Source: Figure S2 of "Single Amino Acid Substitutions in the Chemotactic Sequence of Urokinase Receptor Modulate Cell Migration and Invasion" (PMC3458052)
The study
The authors change one amino acid, serine 90, in the chemotactic sequence of human uPAR, a cell-surface receptor. They express normal uPAR or a version with proline (S90P) or glutamic acid (S90E) at this position in human embryonic kidney (HEK) 293 cells, which lack their own uPAR, and test adhesion, signalling and movement.

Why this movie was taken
It is one of three movies of basal single-cell motility, one per receptor version. It shows clone 293/uPAR S90P-G, plated sparsely in growth medium a day earlier, at 37°C and 5% CO2, with no attractant gradient. Single-panel phase-contrast time-lapse, grey, with no fluorescent marker. Coloured, numbered lines are software tracks of 9 randomly chosen cells; colour only tells cells apart, and whole paths are drawn in both the first and last frames. Other cells are untracked. Stated timing is 70 min at one frame per 15 s, but the file's 350 frames do not match this exactly. No clock or scale bar is visible.

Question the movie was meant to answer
How do cells carrying the S90P receptor move when unstimulated, in distance covered and in directness of path?

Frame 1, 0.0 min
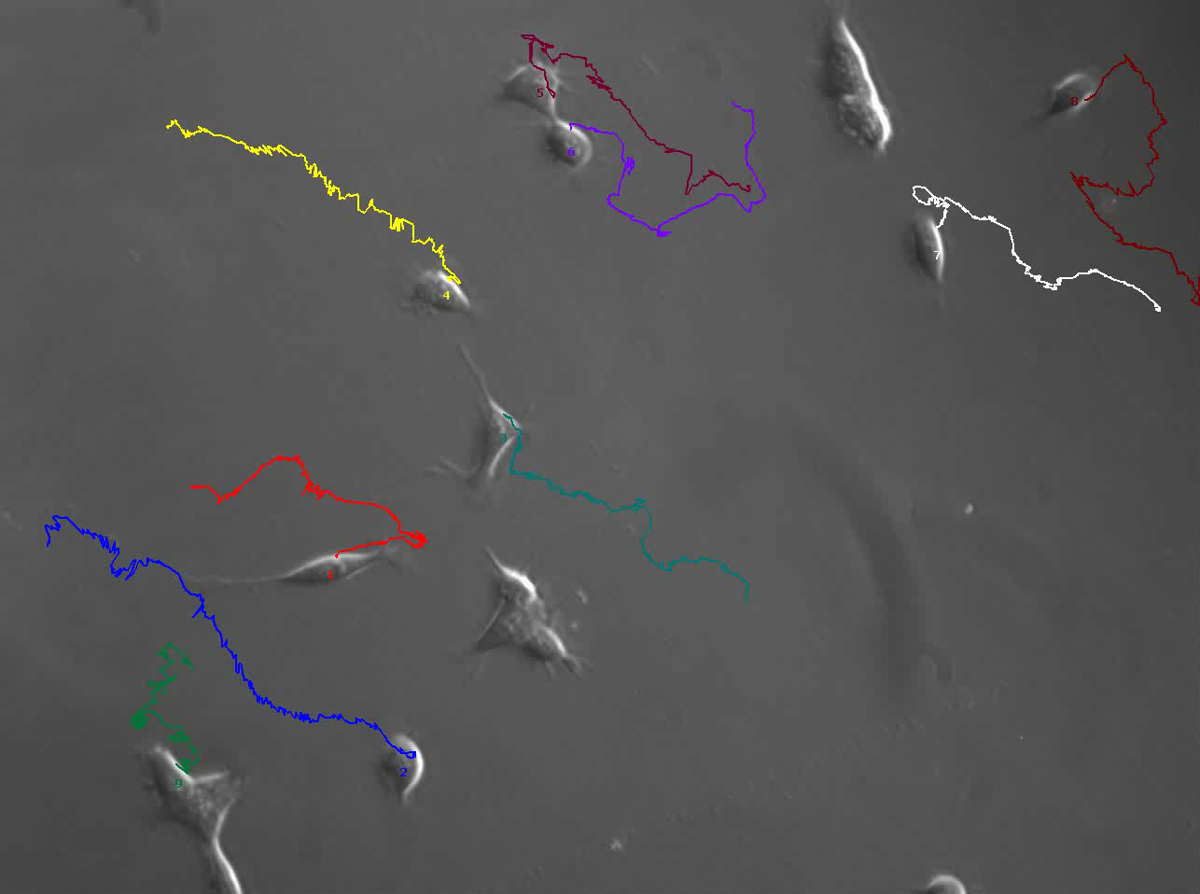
These HEK 293 cells carry human uPAR, a receptor tethered to the outer membrane by a GPI lipid anchor. With no cytoplasmic tail of its own, uPAR must signal through partners; in other work these include integrins and formyl peptide receptors, the latter engaged by the chemotactic sequence around serine 90. Such signals can reach the actin and adhesion machinery that pushes a front forward, grips the substrate and retracts the rear. Here proline replaces serine 90, and the question is how far and how straight cells crawl without stimulation.

The cells are already attached and mostly polarised, but they share no common axis. Cell 1 is a spindle with a long, thin process, probably a trailing tail; cell 3 extends several thin processes; cell 9 is broad and many-armed, perhaps pulled by competing protrusions; cell 2 is compact and crescent-shaped. Cells 5 and 6 touch, so contact could influence their first steps.

The pre-drawn paths show what is coming: cells 2 and 4 make long, fairly direct journeys, cell 1 doubles back, and cell 9 stays near its start. Headings differ between cells, as expected without a gradient. Any effect of S90P needs comparison with the other receptor versions.

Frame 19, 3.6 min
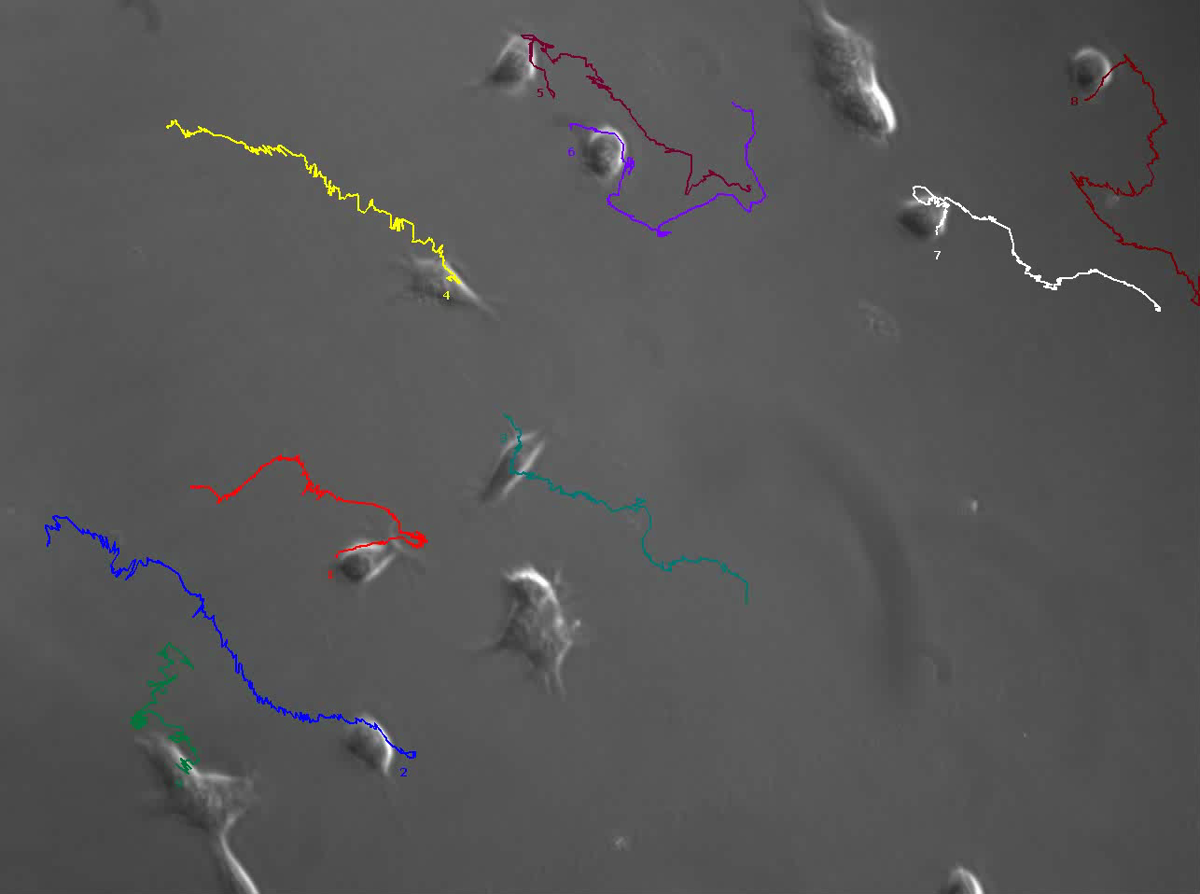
Several cells are completing the rear-release step of crawling. Cell 1's long process shortens mainly between about 1.4 and 2.4 min, while its opposite end stays extended and the body advances toward it. This supports the earlier reading of a trailing tail. Cell 3 likewise loses its long upper process and contracts into a short rod. Such quick shortening probably reflects adhesions letting go under actomyosin tension, with the elastic tail recoiling into the body.

Cells 5 and 6 start joined by a narrow strand, which parts between about 0.8 and 1.2 min; cell 6 then becomes round and the two move in opposite directions. A tail stuck to a neighbour and then released would look like this, as would a late link between daughter cells; contact inhibition is possible, but one separation cannot prove it.

Cell 7 contracts from a spindle to a compact form while moving toward its first turn, and cell 8 rounds up, so shortening is common here but not synchronised. Cell 2 has already moved about a body width along its path, whereas cell 4 mainly draws out a tapered end opposite its coming route, probably a tail still held by adhesions. Cell 9 stays broadly spread and nearly stationary.

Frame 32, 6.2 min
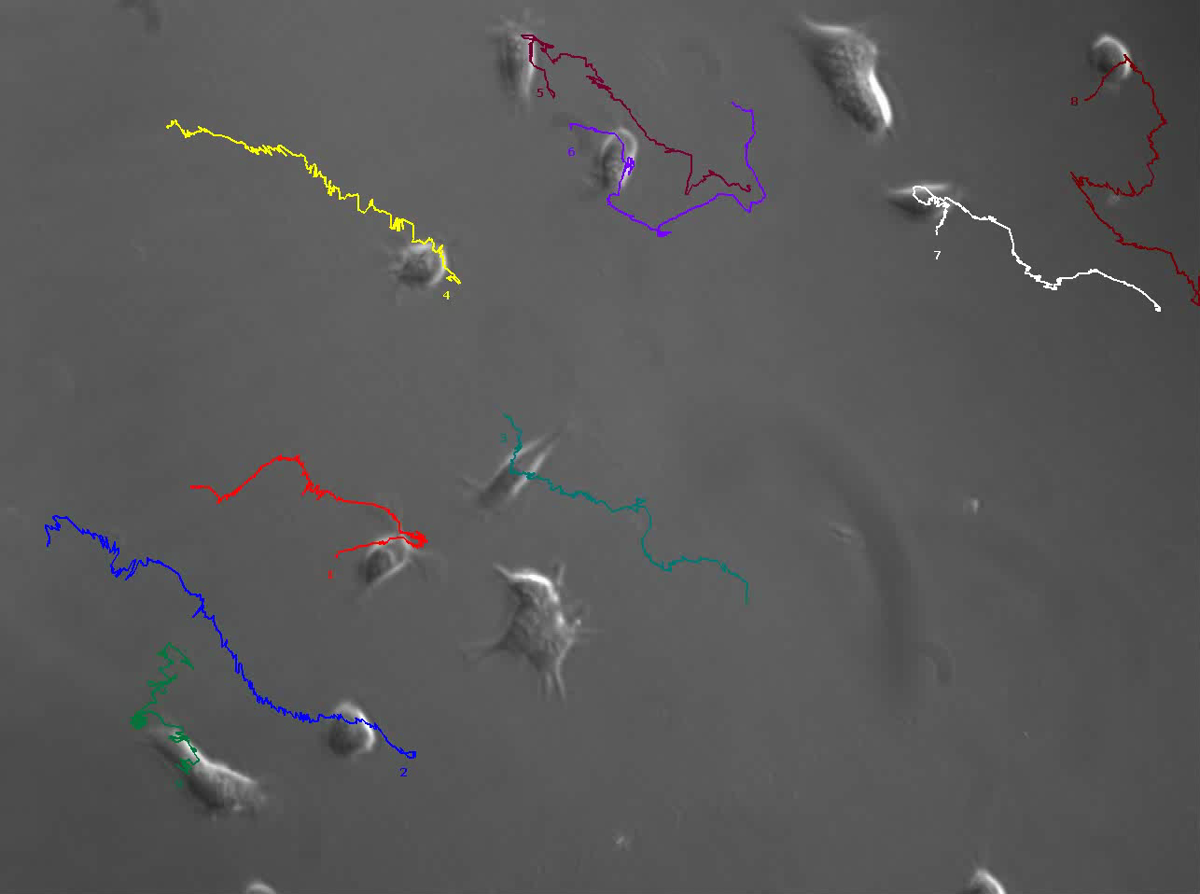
Cell 9 loses a long anchor within seconds: its thick lower process is stretched at 4.8 min and has parted by 5.0 min, and the body then draws in from a broad, many-armed shape to a smoother, elongated one. The far part does not recoil with it but stays behind as a rounded edge at the same place, so this was probably a strand shared with a neighbouring cell that parted under tension, rather than a tail leaving the substrate. The parting gives cell 9 little net travel, so detachment alone does not produce migration.

Cell 4 behaves differently: its tapered end shortens mostly between 4.0 and 4.8 min, then the compact, spiky body shifts along its route, supporting the tail reading. Cells 2 and 8 keep advancing while rounded, and cell 1 creeps toward its extended end.

Cell 7 re-elongates into a spindle, cell 5 lengthens, and cell 3 again extends fine processes at both ends. Contraction is thus followed by renewed extension, probably through fresh actin assembly and adhesion, each cell on its own schedule.

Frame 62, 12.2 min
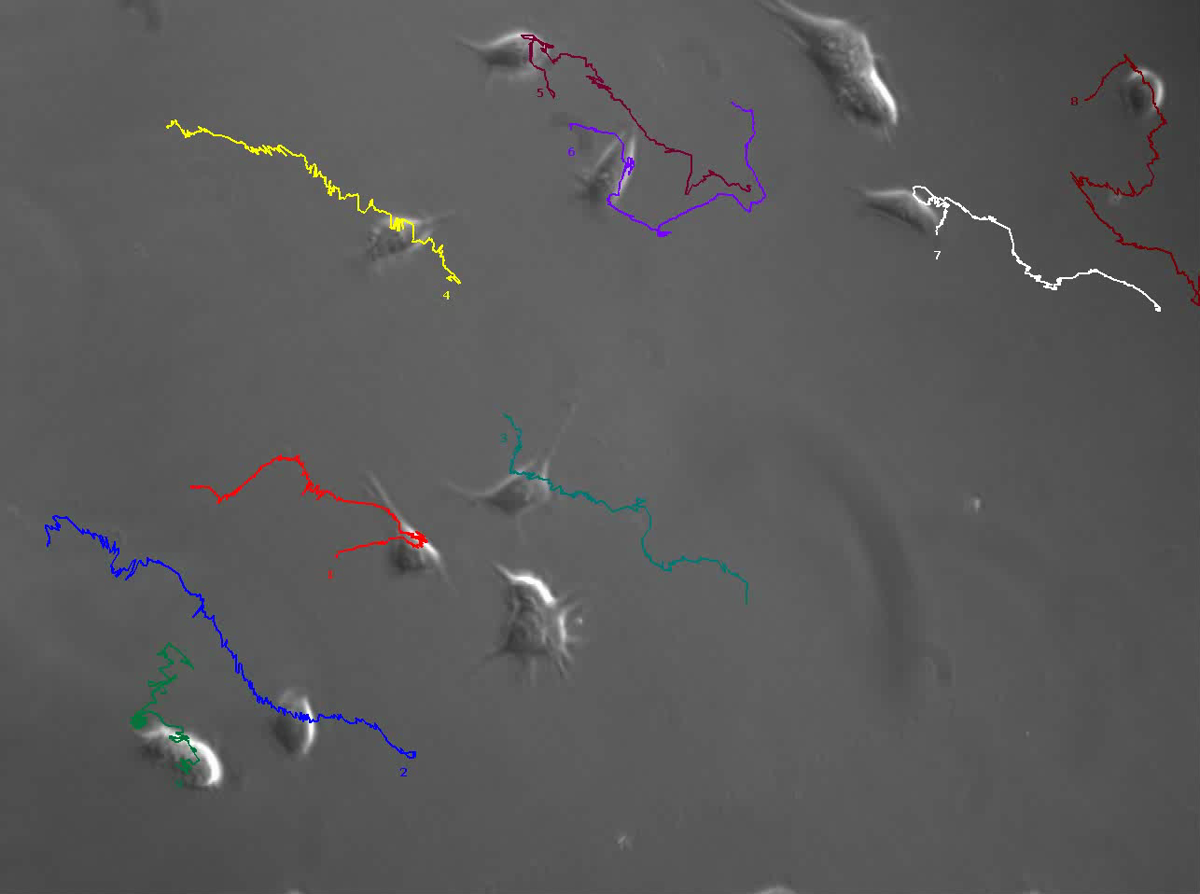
Cell 1 swings its long axis round but has not settled on a new front. Its lower tail withdraws mainly between 10.4 and 11.4 min, while a thin process that began growing earlier lengthens from the other side, along the drawn return path, and a shorter one appears at the opposite end. Release at one site overlaps with protrusion at two others, so actin assembly and adhesion are probably being shifted between competing ends.

Cell 9 holds its spiky lower end until about 10 min, then retracts it into a smooth, rounded edge by 12.2 min, shifting the body toward its next tracked position. Here release does yield a short displacement.

Cell 2 advances more steadily, about another body width, becoming a crescent set across its path. A broad front is likely, unlike the tail-dragging spindles. Cell 8 also advances while compact, and cell 4 spreads as it moves. Cells 5 and 7 extend tapered processes away from their later routes, so a protrusion does not always set direction.

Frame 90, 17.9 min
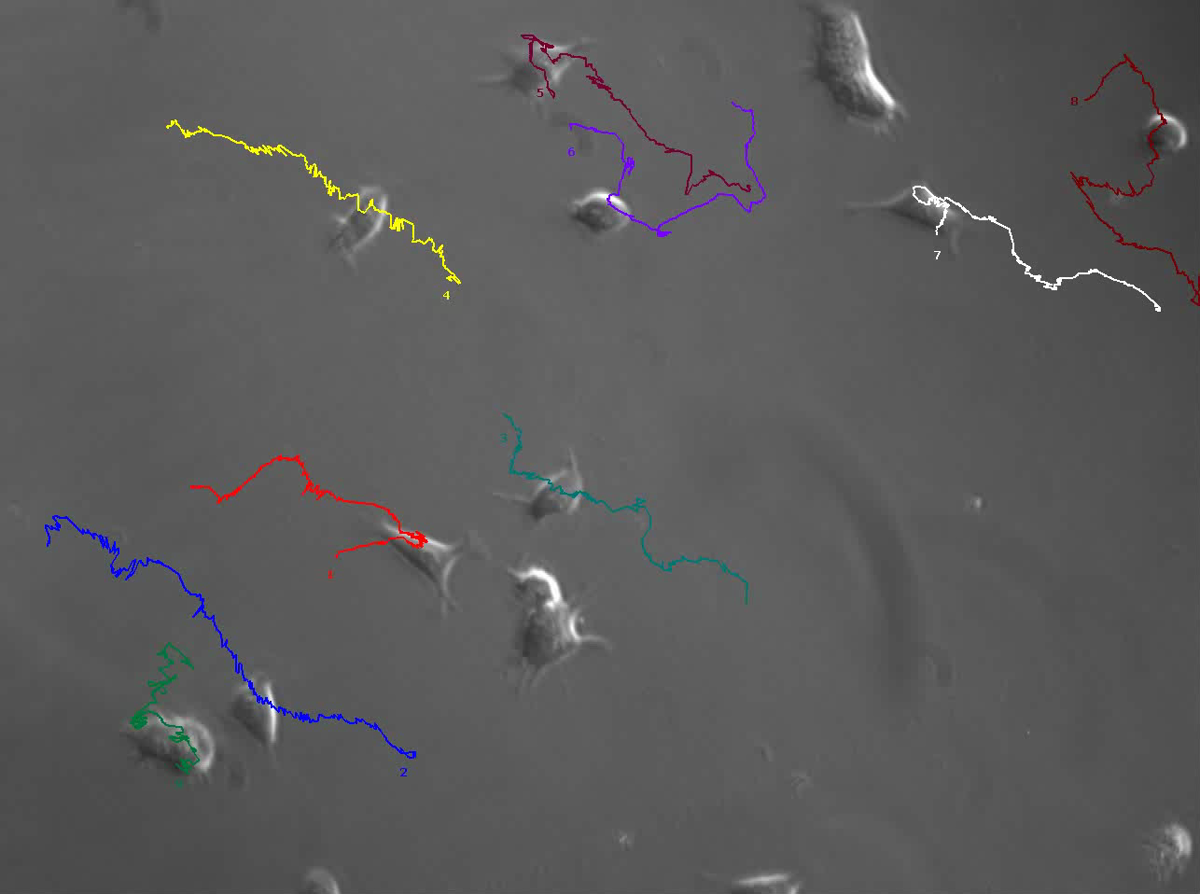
Cell 1 still has competing ends. The thin process along its future return route shortens, mostly by 16 min, while the opposite end widens into a two-cornered edge, concave between the corners, as expected where actomyosin tension spans two adhesion sites. The body hardly travels.

Cell 3 shows a successful release. Its two long processes hold until about 16.8 min, then shorten within about a minute as the body moves forward along its route. Cell 5 loses its tapered process by 14 min, then regrows several as it starts to turn. Cell 7's similar process now trails while the body edges the other way, so it is probably a tail.

Cell 6 collapses from a spindle to a compact crescent between 13.8 and 14.4 min and advances, while cells 2, 4 and 8 continue along their routes. Cell 9 reshapes its rounded edge with little travel.

Below cell 3, an untracked, spread, many-armed body begins to divide into a small granular upper lobe and a larger smooth lower one from about 15 min. It did not round up first, so overlapping cells coming apart or a bulging part of one cell fit as well as division. Motility without a gradient thus mixes steady crawling with hold-and-release steps.

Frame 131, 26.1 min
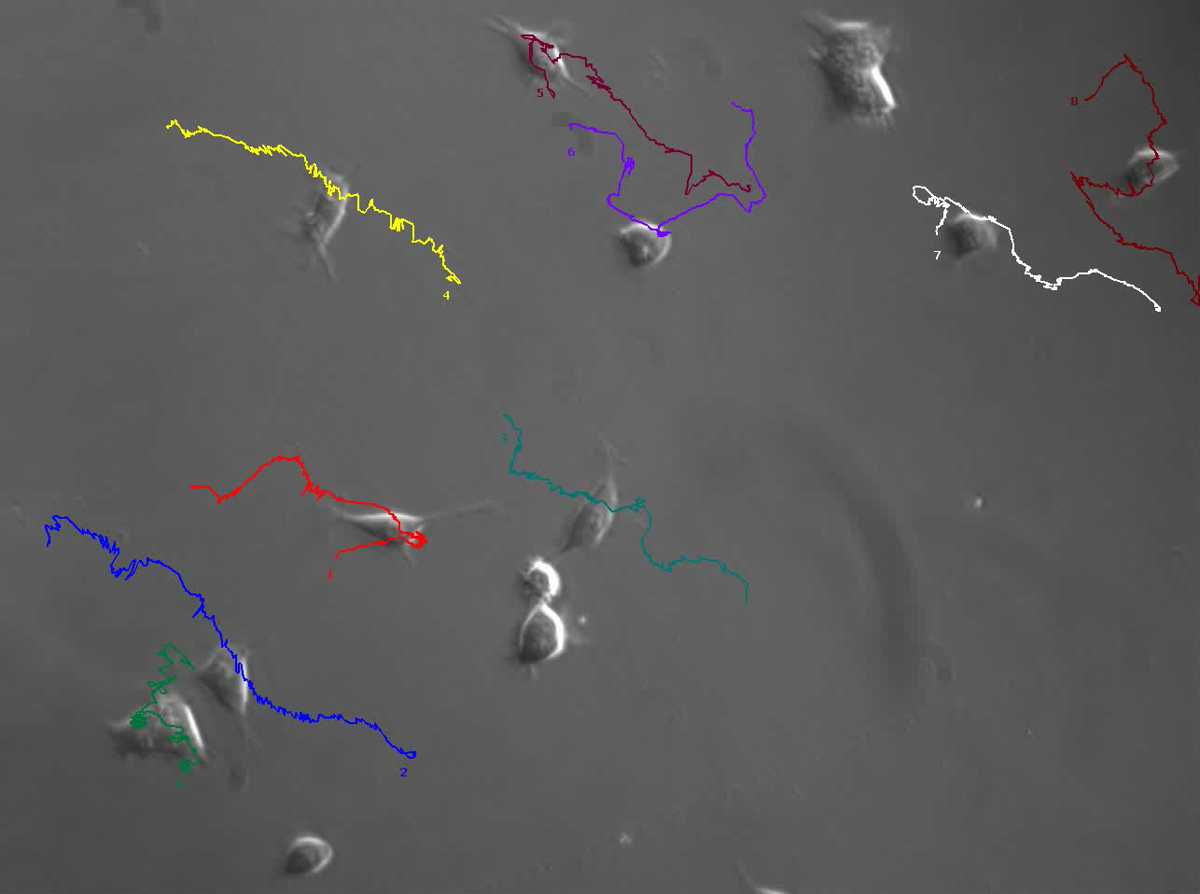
Cell 1 now commits to its reversal. The two-cornered edge I read as a competing end becomes the rear: one corner is drawn into a long process that is still extended at 24.5 min and almost gone by 26.1 min, while the other becomes a thin strand. The opposite end stays extended and the body moves toward it along the return route, so actomyosin pull probably released one adhesion while the other still holds as a tail.

Cell 7 loses its long process by 19.3 min, draws out a second, thinner one that is gone by about 24 min, then becomes compact on its route, confirming the tail reading. Cell 6 draws out a trailing process and retracts it between about 24 and 26 min while advancing. Cell 2 also drags and releases a thin tail by 21.5 min, so its front is not always broad and tail-free; it then reaches cell 9's side without an obvious halt.

Cell 3 rounds briefly, then stretches into a spindle across its route, so its long axis does not predict heading. Cell 5 narrows from many arms to a spindle. Cell 9 again reshapes more than it travels.

The untracked body below cell 3 tightens to a waist by 22.5 min and then to a narrow neck between two rounded, unequal parts.

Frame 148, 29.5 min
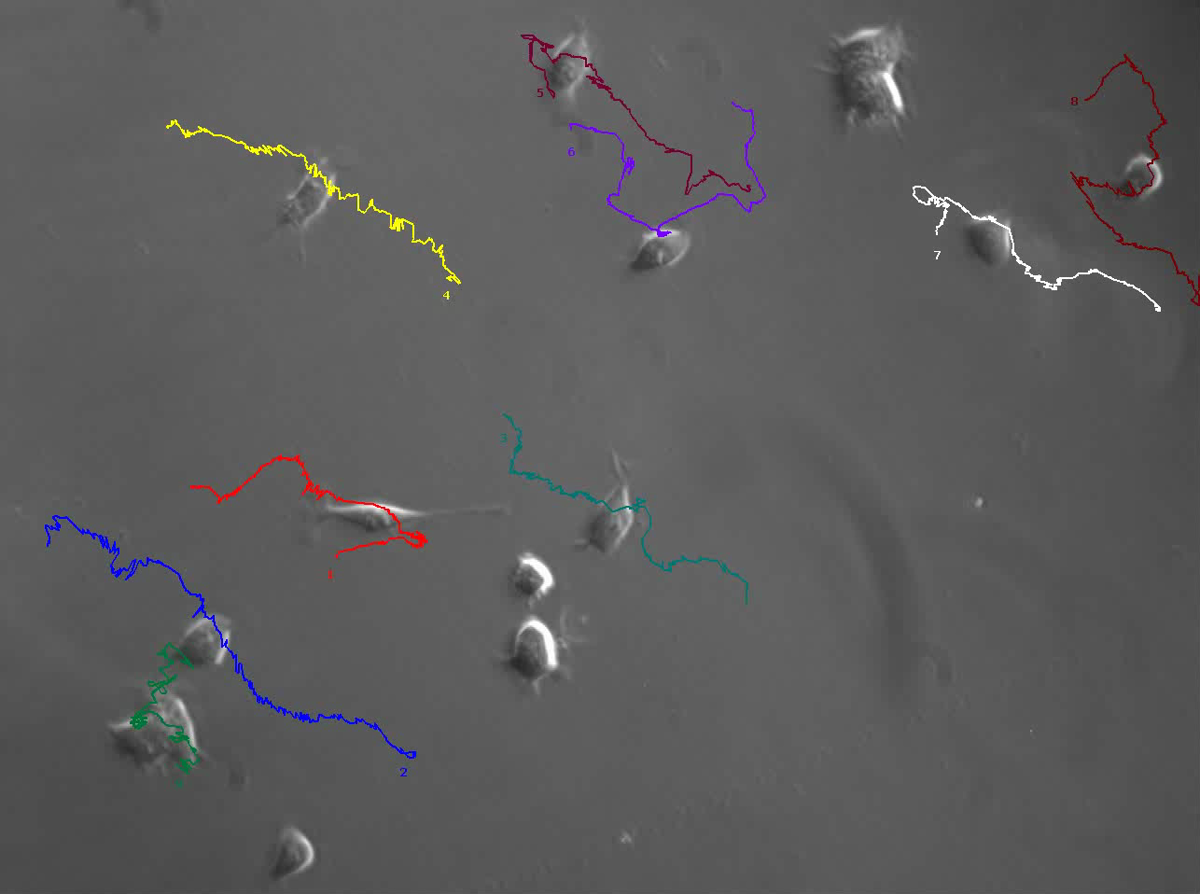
Rear release now feeds travel in several cells. Cell 2, beside cell 9, pulls in a second lower tail by about 27 min and its body gathers into a compact form further along its route. Two tails in succession show that this steady traveller also moves by hold and release.

Cell 1 loses its remaining short rear corner, while the thin strand keeps its far attachment and stretches into a straight tail as the front lengthens along the return route. Actomyosin tension is probably pulling against one last adhesion. Cell 3 retracts its lower process between 28.9 and 29.5 min as the body moves along its track.

Cell 5 draws in its spindle ends, then starts its long outward leg with new small processes. Cells 6 and 7 advance, whereas cell 9 hardly moves.

The two rounded, untracked parts below cell 3 come apart: their neck is thin at 28.1 min and broken by 28.7 min. They are now separate, but unequal, and the upper one is small and studded with short projections. Division is possible; two overlapping cells letting go, or one cell shedding an unhealthy neighbour, would look similar and better fits the unequal sizes and the lack of rounding beforehand.

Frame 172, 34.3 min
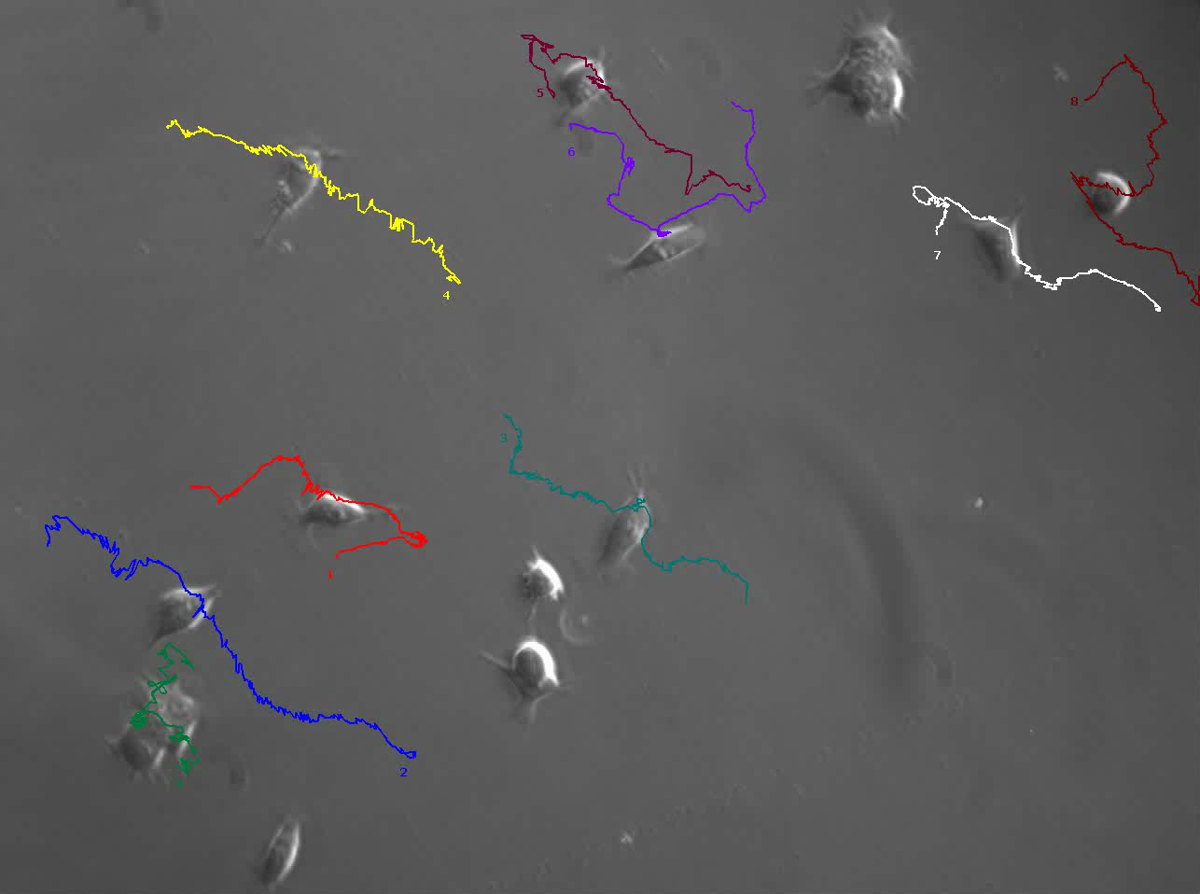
Cell 1 is finishing its reversal by letting go at the rear. Its straight tail holds until about 31.9 min, even as the body creeps along the return route, then shortens over some two minutes to a thin, beaded remnant. The cell ends up compact, while its front gains little. This slower retraction suggests stepwise loss of adhesions, or adhesions sliding under actomyosin tension, rather than one sudden snap.

Cell 6 elongates along its next leg and draws out a new tail, so polarity and heading agree here. Cell 4 instead stretches processes across its route and moves little. Cell 2 passes clear of cell 9, regaining pointed corners as it advances, so this encounter did not visibly redirect it. Cell 8 keeps travelling while compact; cell 9 again mostly reshapes.

Of the two rounded, untracked cells, the lower extends several new processes and is re-attaching, while the upper stays small and round with short projections. Equal daughters would usually re-spread together, so this difference weakens the division reading without excluding it.

